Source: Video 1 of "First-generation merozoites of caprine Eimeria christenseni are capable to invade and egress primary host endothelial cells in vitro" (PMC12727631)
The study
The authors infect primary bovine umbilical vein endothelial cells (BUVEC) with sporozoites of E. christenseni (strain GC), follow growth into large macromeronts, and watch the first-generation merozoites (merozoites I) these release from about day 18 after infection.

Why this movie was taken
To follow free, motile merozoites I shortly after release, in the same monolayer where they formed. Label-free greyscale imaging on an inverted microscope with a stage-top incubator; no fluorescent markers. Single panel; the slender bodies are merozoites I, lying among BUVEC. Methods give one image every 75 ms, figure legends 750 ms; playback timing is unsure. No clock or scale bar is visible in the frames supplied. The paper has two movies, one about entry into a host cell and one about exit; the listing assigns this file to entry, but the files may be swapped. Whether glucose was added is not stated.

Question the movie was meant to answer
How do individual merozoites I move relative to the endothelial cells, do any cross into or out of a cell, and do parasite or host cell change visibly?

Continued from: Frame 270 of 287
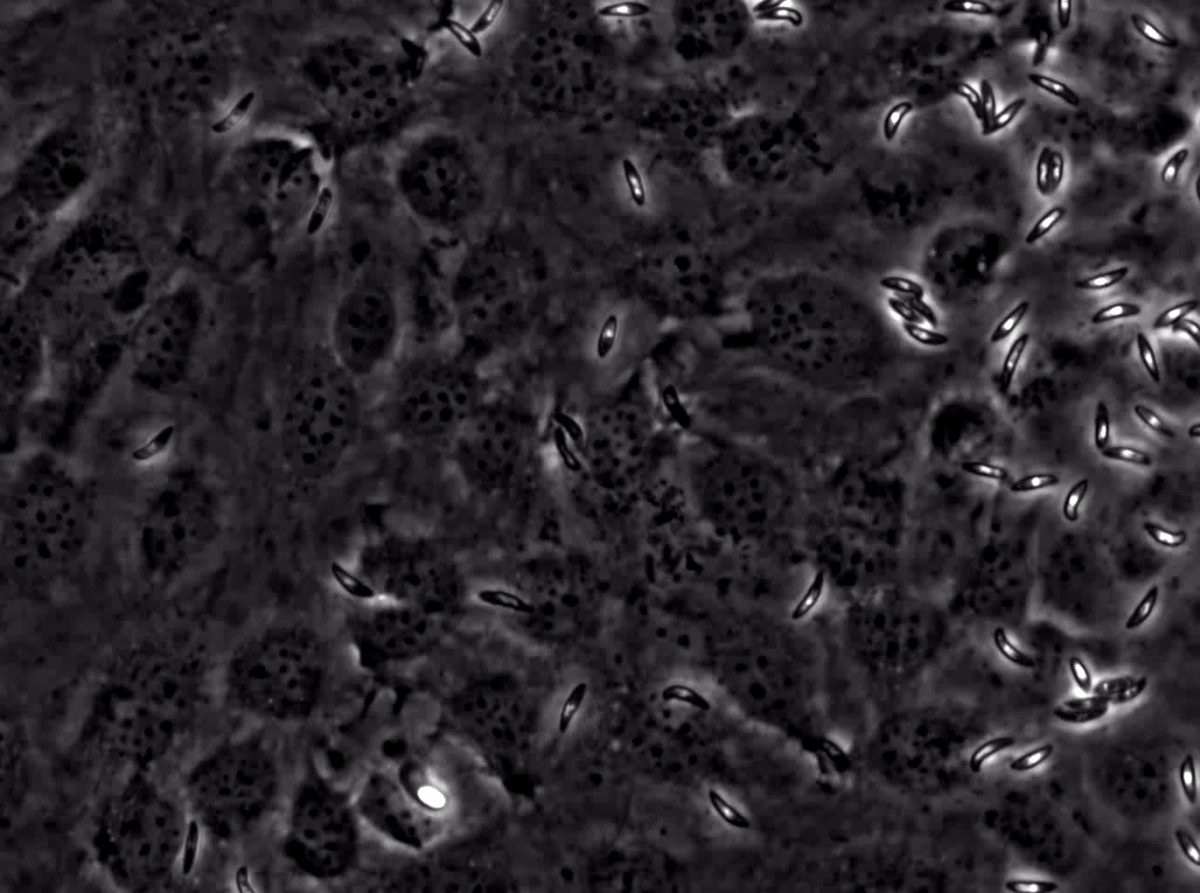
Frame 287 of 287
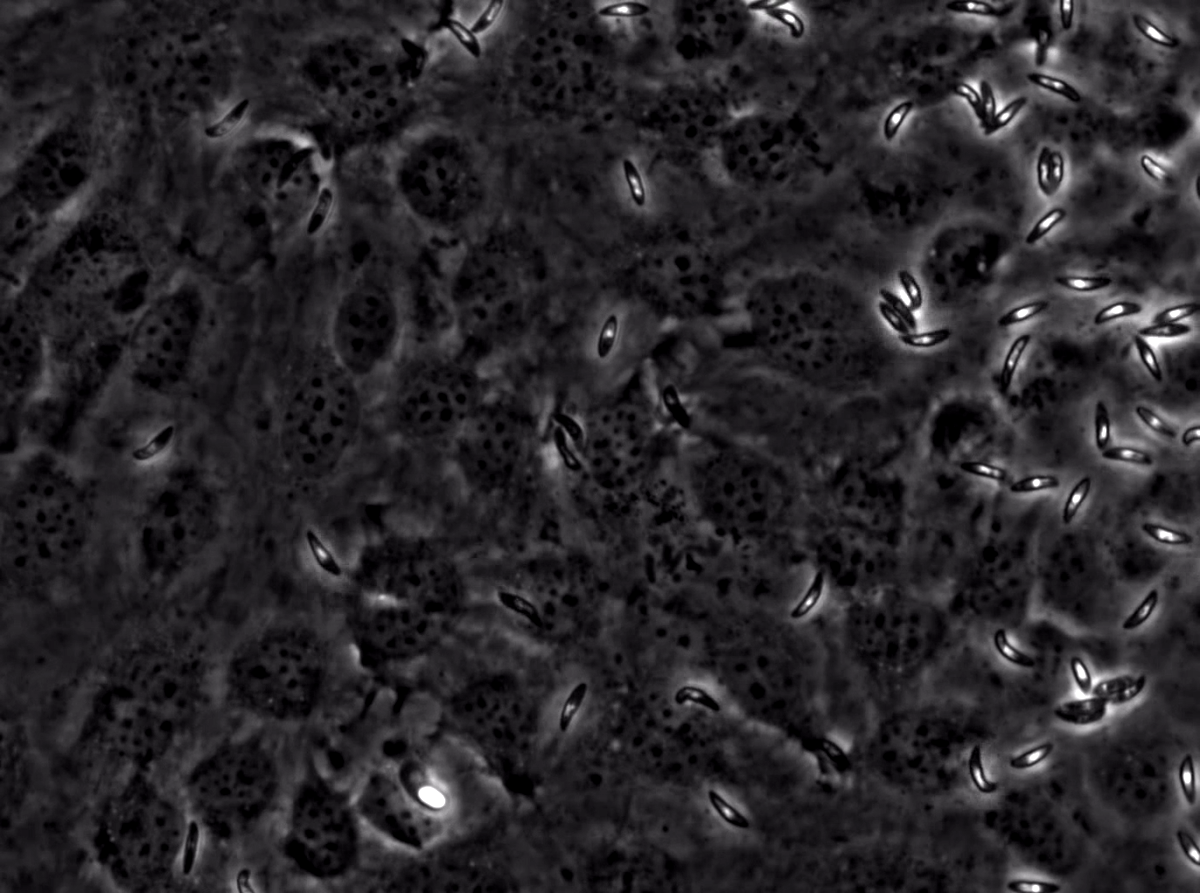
The merozoite that left the speckled nucleus moves clear of it. It glides about three-quarters of a body length further, turns steeper and becomes strongly refractile, like the free merozoites around it. The bright patch stays where it had lain and hardly fades, so the host cell keeps a mark after the parasite has gone, although its nucleoli and outline persist. A real change in the host cell is therefore likelier than the parasite's own halo, and exit is the best reading, though without a membrane marker it is not proven.

A stationary cluster also comes apart. Four merozoites lie side by side near an endothelial nucleus until, late in the interval, one outer member swings steep and the other turns the opposite way, while the middle pair shifts less. Opposite turns suggest that each parasite pulls with its own motor as mutual grip loosens, though what triggers this is unseen.

Elsewhere, one parasite swings through upright early, then pauses. Another slides onto the neighbouring speckled nucleus and darkens. The one on a third nucleus creeps and hooks more sharply without leaving. Merozoites are therefore still gliding, flexing and testing host cells as the movie ends, and no host cell lyses or retracts.

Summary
Merozoites I search the endothelial monolayer in intermittent bouts, each moving independently. As in other apicomplexans, an actin–myosin motor under the membrane probably pulls surface adhesins rearward, while uneven grip and body flexing steer. By frame 30 a minority glide one to two body lengths while neighbours stay put, which rules out a shared current. They hook, pivot, leave clusters and glide along arcs, and turning sense varies between parasites and within runs. One crosses a dark rounded host structure (frames 73–97), loops back to it by frame 159 and leaves again by 244, its outline whole throughout, probably gliding over it.

The main event is slower. A dark merozoite lies over a speckled nucleus, apparently shortened, without moving until about frame 170. It becomes notched, then sharply kinked (178–194), and springs open between frames 194 and 195. It creeps, then glides off its site (256–270) and is free, longer and refractile by 287. A bright patch stays in the host cell where it lay. Timing in seconds is unresolved.

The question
Largely answered. Movement is clear: gliding, pivoting and flexing. Entry is not demonstrated; several merozoites darken on moving over nuclei, but none shows a travelling constriction. Exit is probable for one merozoite, followed without a break from rest over the nucleus to freedom. Kinking, sudden release, gain in length and halo, and the lasting mark together favour emergence over gliding off the surface, but phase contrast cannot show the membrane. A second merozoite may also have exited (frames 120–131), leaving a fainter streak that fades.

The paper's other movie, listed as exit, shows the opposite at what appears to be the same nucleus: a haloed merozoite glides onto it, darkens and settles there. The site was dull before it arrived, so the patch is not a fixed feature. The two files therefore look swapped. Parasites change by flexing; the host cell shows a local mark but no lysis or retraction.

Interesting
1. The patch on the nucleus appears beside the kinked parasite, is fully uncovered once it leaves, and barely fades over the last 18 frames. It could be a dent, a track through the nuclear region or a slow-healing opening. That the host cell changed is fairly secure; the nature of the change is a guess. Imaging labelled nuclear envelope and host membrane, with a dye that enters only breached cells, would test it.

2. If the settled and departing parasites are the same, a merozoite can enter a cell and leave without dividing. *Plasmodium* sporozoites cross cells in this way before settling (PMC8247013). Low confidence, because the two movies are not shown to be continuous. Staining external parasites before permeabilisation, at intervals, would test it.

3. Sharp hooks open reversibly, and turning sense can change within a run. The merozoite's cytoskeleton may be flexible enough to steer, unlike a fixed curve that sets handedness. Moderate confidence. Three-dimensional tracking on plain coated glass, with and without actin or myosin inhibitors, would test it. Other merozoites never move; whether they are spent, firmly attached or intracellular is unknown.

